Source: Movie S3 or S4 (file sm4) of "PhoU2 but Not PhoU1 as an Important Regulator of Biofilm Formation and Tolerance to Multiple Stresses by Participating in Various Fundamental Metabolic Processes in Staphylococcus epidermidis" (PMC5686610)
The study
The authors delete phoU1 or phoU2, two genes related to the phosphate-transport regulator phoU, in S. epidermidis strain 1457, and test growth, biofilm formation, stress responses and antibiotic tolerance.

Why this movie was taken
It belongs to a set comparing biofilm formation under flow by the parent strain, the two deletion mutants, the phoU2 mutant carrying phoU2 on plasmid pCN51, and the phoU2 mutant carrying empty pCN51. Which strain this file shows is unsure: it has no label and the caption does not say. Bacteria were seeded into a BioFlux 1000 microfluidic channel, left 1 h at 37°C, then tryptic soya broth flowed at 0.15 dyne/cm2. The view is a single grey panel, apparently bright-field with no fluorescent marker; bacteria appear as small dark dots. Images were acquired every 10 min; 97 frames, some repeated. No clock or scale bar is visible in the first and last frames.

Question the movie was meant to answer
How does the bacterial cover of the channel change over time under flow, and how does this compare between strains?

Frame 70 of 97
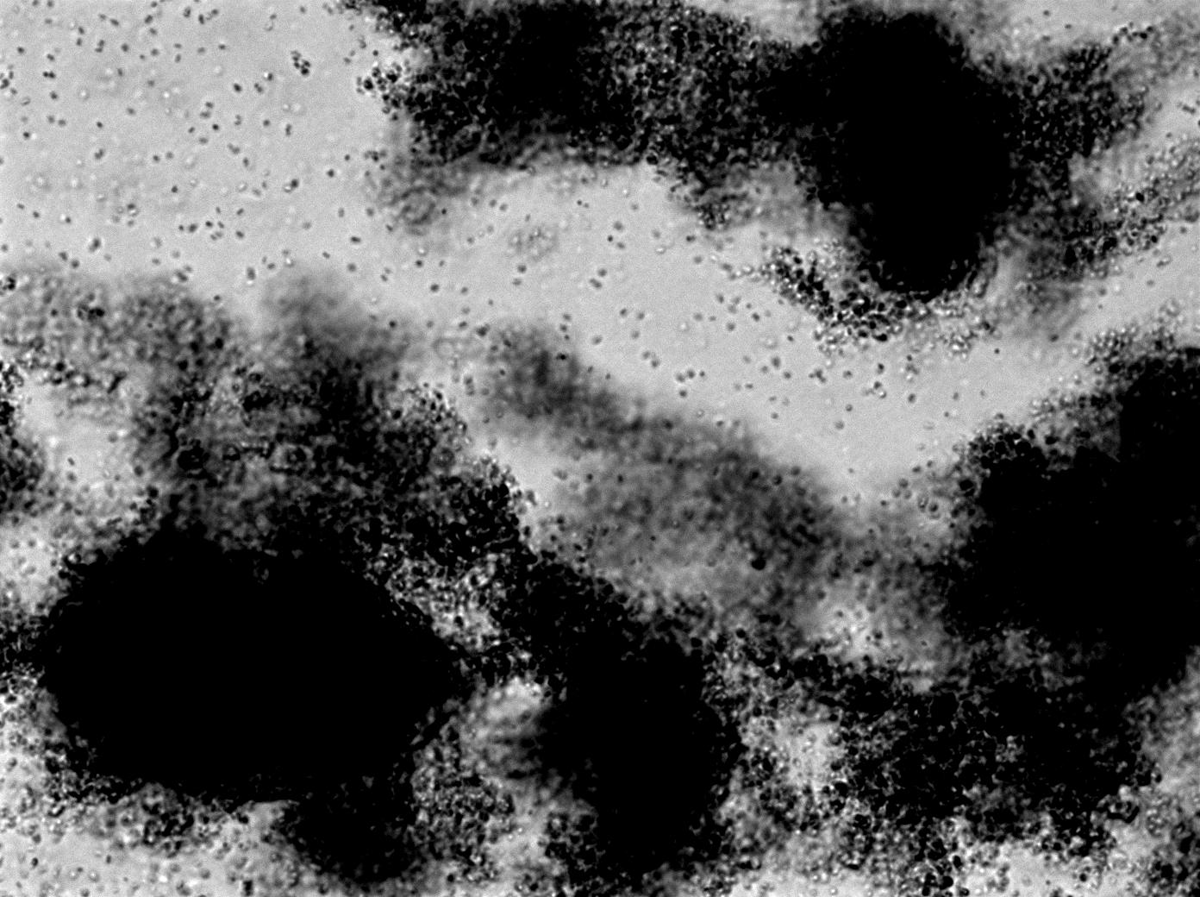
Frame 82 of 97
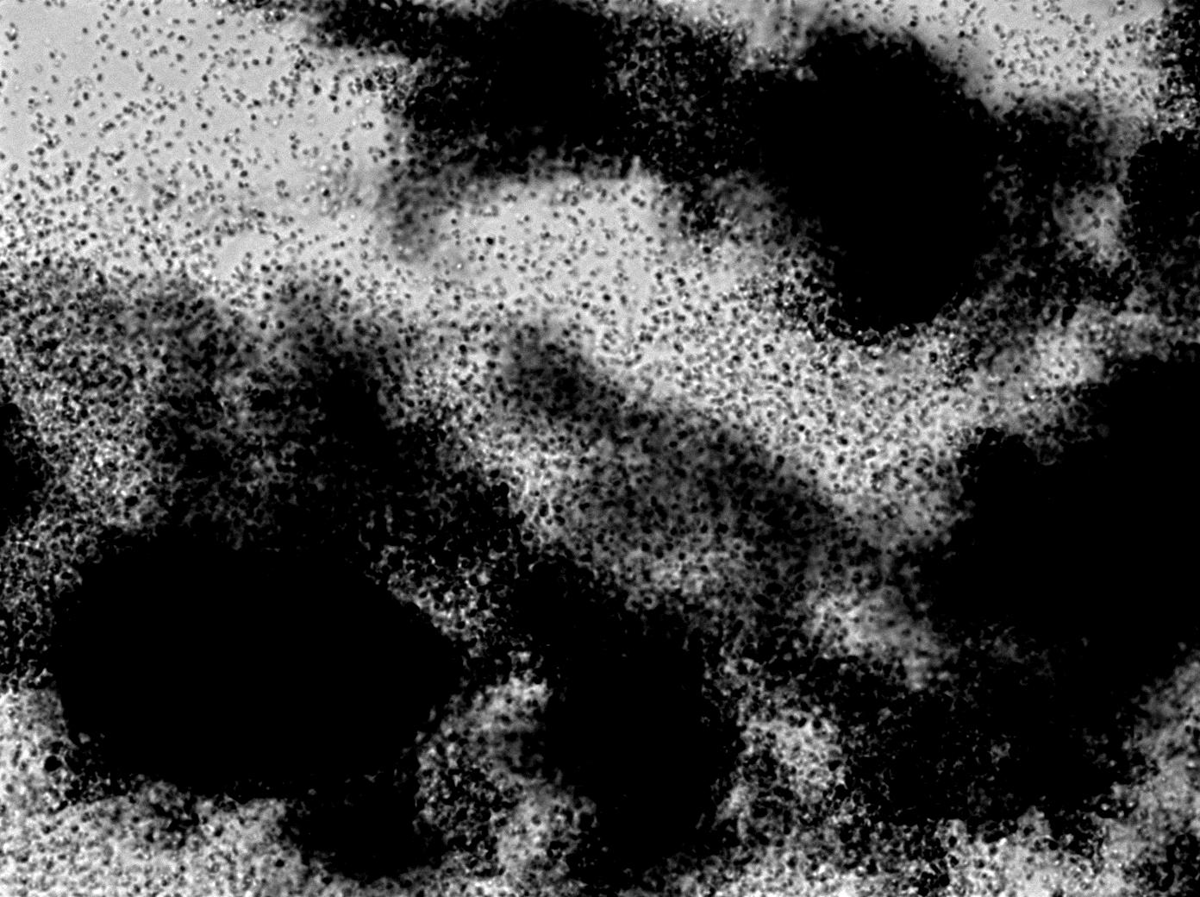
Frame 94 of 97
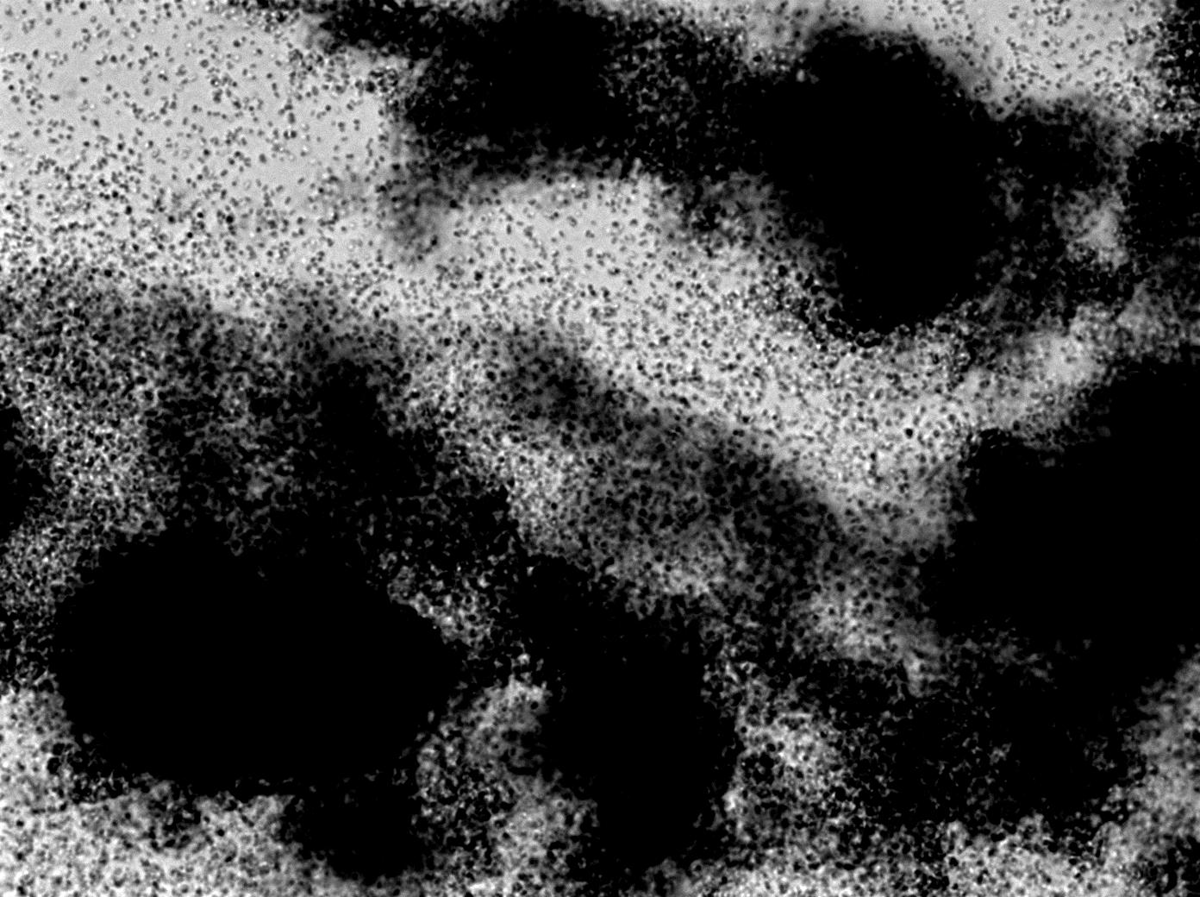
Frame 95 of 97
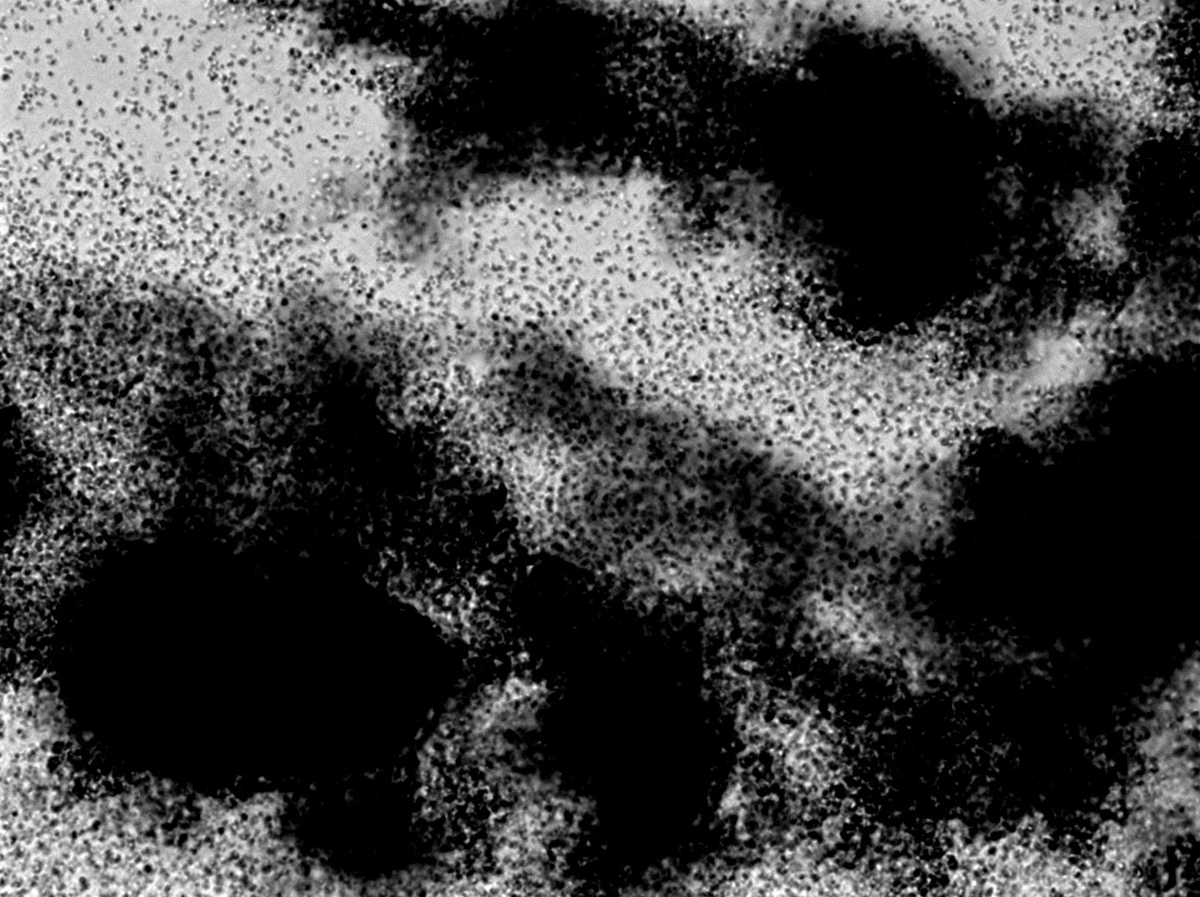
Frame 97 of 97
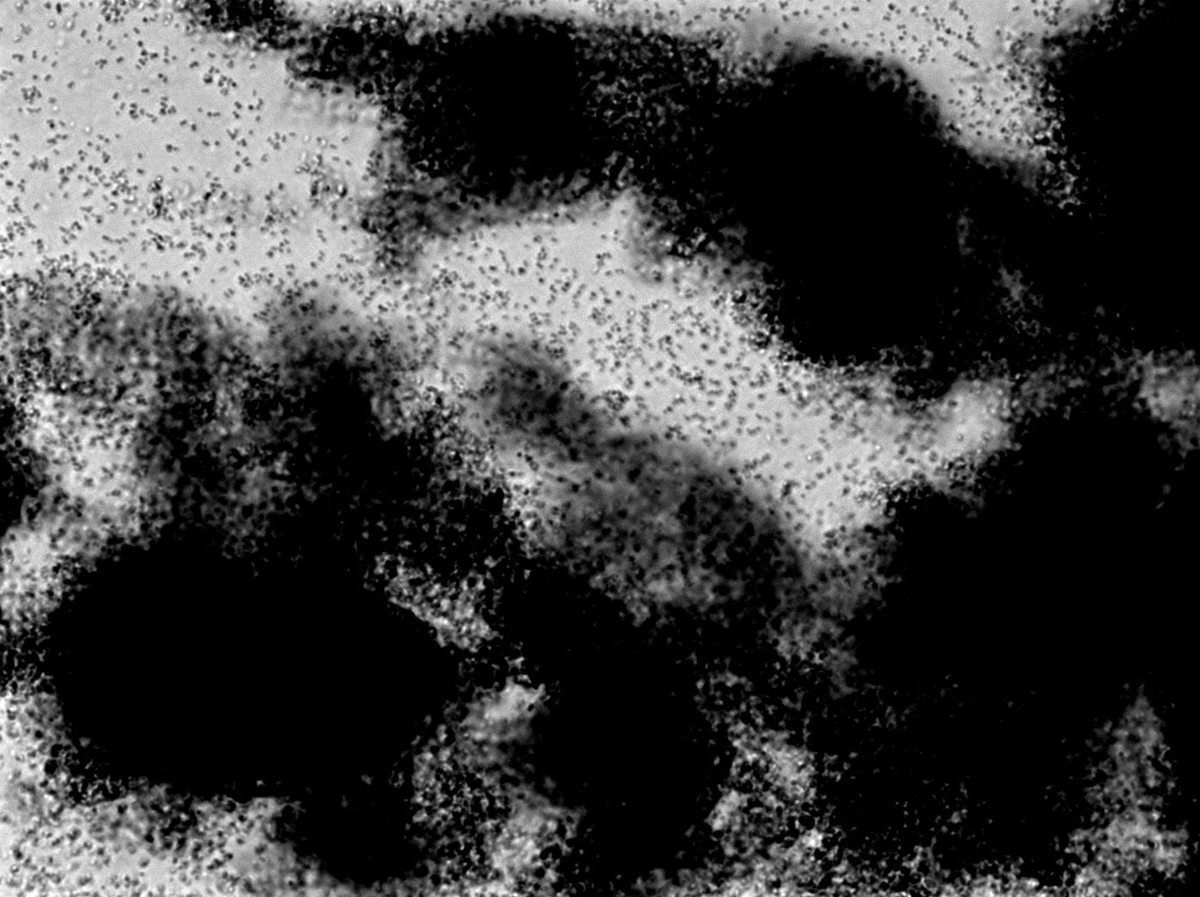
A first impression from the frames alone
Transport stops field-wide as a loose layer appears, then restarts with washout and sliding. Seen: between frames 72 and 75 the nearly clear lane fills with cocci. From then to frame 95 no aggregate arrives, no mass slides and no margin grows. By frame 97 loose cells have thinned and the upstream masses have moved downstream. Inference: simultaneous arrest of every kind of transport points to near-stopped flow, and the end to its return, more than to a biofilm programme. In a pressure-driven channel, biofilm could throttle its own flow and then yield, but an empty inlet well or an operator pause and refill would look similar. If instrumental, the final cover is not a biofilm measure at the nominal shear.

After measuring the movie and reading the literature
Biofilm movie freezes, probably from stalled flow
In one of five films, for about three and a half of sixteen hours nothing arrives, grows or slides while loose bacteria collect, and then everything moves again, which looks as if the liquid nearly stopped, though flow itself was never measured and the cause is unknown.

Said first: velocity, pressure and well volumes are unavailable, so stalled flow is inferred from one event in one of five movies.

The observation is real, with small corrections. In sm4 the lane is sparse until frame 70. Cells accumulate from 71, fastest at 73-74, and plateau at 75 (48 to 207 spots in the upper lane). Cover had risen 0.043 per frame; over 76-95 it is flat at 0.00012 +/- 0.0001. The same measures register the aggregates lodging at 67 and 70 and the restart, though saturated cores hide thickening. No frames repeat. Between 95 and 96 masses move together and loose spots fall by about a quarter.

The layer is mostly unattached: patterns correlate at only 0.11-0.30 over 10 min in the freeze, against 0.70-0.73 at 96->97. They were equally uncorrelated before the arrest, so this shows loose cells, not still liquid. The argument for near-stopped flow (about 80%) is that arrivals, sliding and growth end together and return together.

The cause is open. sm5 probably shares the run: Fig. 6 axes agree to about 1 s, and stage jitter correlates with sm4 but not between sm5 and sm1-sm3. Its changing component turns upward at 69-70 in 4 of 4 quadrants, and it darkens at 92-96. That hints at a shared loss of drive (about 40%). Against it: one defocused channel, gradual change, other slope changes with no null computed, a surge 3-4 frames early, cover that keeps creeping, and period-3 jitter in which other lags fit as well or better. PMC4126748 says BioFlux 200 flow is controlled per channel. Self-blockage (about 35%) has an aggregate lodging at 70 just beforehand, and 2 of 4 other movies plug and blow out; but no plug is in view. Release of cells under steady flow is about 15%.

The paper plots the plateau without comment in the passages read. Its complemented-strain curve is flat at 83% from 12 h, and my curve reproduces it with the final dip. The empty-vector peak, 35% at 15.8 h, is the sm5 surge. So 2 of 5 plotted maxima and times may not measure biofilm capacity at the stated shear. The Fig. 6 table swaps these two strains relative to its panels. The separate static assays do not depend on this.

Nearest known work, PMC6637047, already reports BioFlux channels blocked by staphylococcal towers. What remains is a caution about one metric.

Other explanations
1. Self-throttling by this channel's biofilm, then yield (about 35%). For: a large aggregate lodges between 69 and 70, one frame before the layer starts. 2 of 4 other movies plug and clear: sm1 is opaque at about 44-52 and clear by 59, sm2 mostly clear by 62-64. PMC6637047 reports towers blocking BioFlux channels. Against: an open lane is visible in sm4 throughout, so the plug must lie outside the field; the sm5 changes would be coincidence.
2. Inlet running dry then refilled, or an operator pause (within the 40% for shared drive, or this channel alone, about 5% more). PMC6637047 equates 0.15 dyne/cm2 with 16 ul/h, so about 0.19 ml by 12 h if the geometry is the same. Well volume is not stated. Untested.
3. Cell release into a lane with unchanged flow (about 15%). For: loose cells appear when upstream biomass is large, and lane patterns were already turning over before the arrest. Against: it does not explain simultaneous loss of arrivals, sliding and growth, or the one-frame restart.
4. Imaging artefact (under 5%): repeated frames excluded; focus and stage jitter exist but cannot give this ordered layer, plateau and restart.

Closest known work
Nearest: PMC6637047 (opened, passages): S. aureus in a BioFlux 1000, TSB at half strength, shear including 0.15 dyne/cm2. Towers form, detach, move downstream, and some block the channel entirely. Same: device, genus, shear range, blockage. Different: species. Left as new: only the timing of a freeze with a loose mobile layer and restart, and its effect on this paper's readouts; the passages read do not describe these.
PMC12844980 (opened, passages): S. aureus BioFlux cover divided into growth, exodus and regrowth. Same: cover against time. Different: no stalled-flow reading in the passages seen.
PMC4126748 (opened, passages): MRSA in a BioFlux 200, says flow is controlled individually per channel, which speaks against a shared drive fault if it holds for the BioFlux 1000. No stall found.
PMC5686610 (source): plots the plateau without interpreting it.
PMC4538384, PMC9803713, PMC7531952, PMC5064449: search abstracts only.

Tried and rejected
Repeated frames as the cause of the freeze: none found. Margins creeping during the freeze: gain and loss balance. A fixed layer: rejected by low lane correlation against the 96->97 control. Lane correlation as a test of stopped flow: failed, as it is equally low before the arrest. Exact frame alignment of sm4 and sm5 from stage jitter: failed. Growth as cause of the sm5 surge: darkening about doubles per 10 min at 92-95, too fast for division (inference). A matching stop in sm1-sm3: not testable, different run and image size, and sm1 and sm2 had largely cleared by 64.

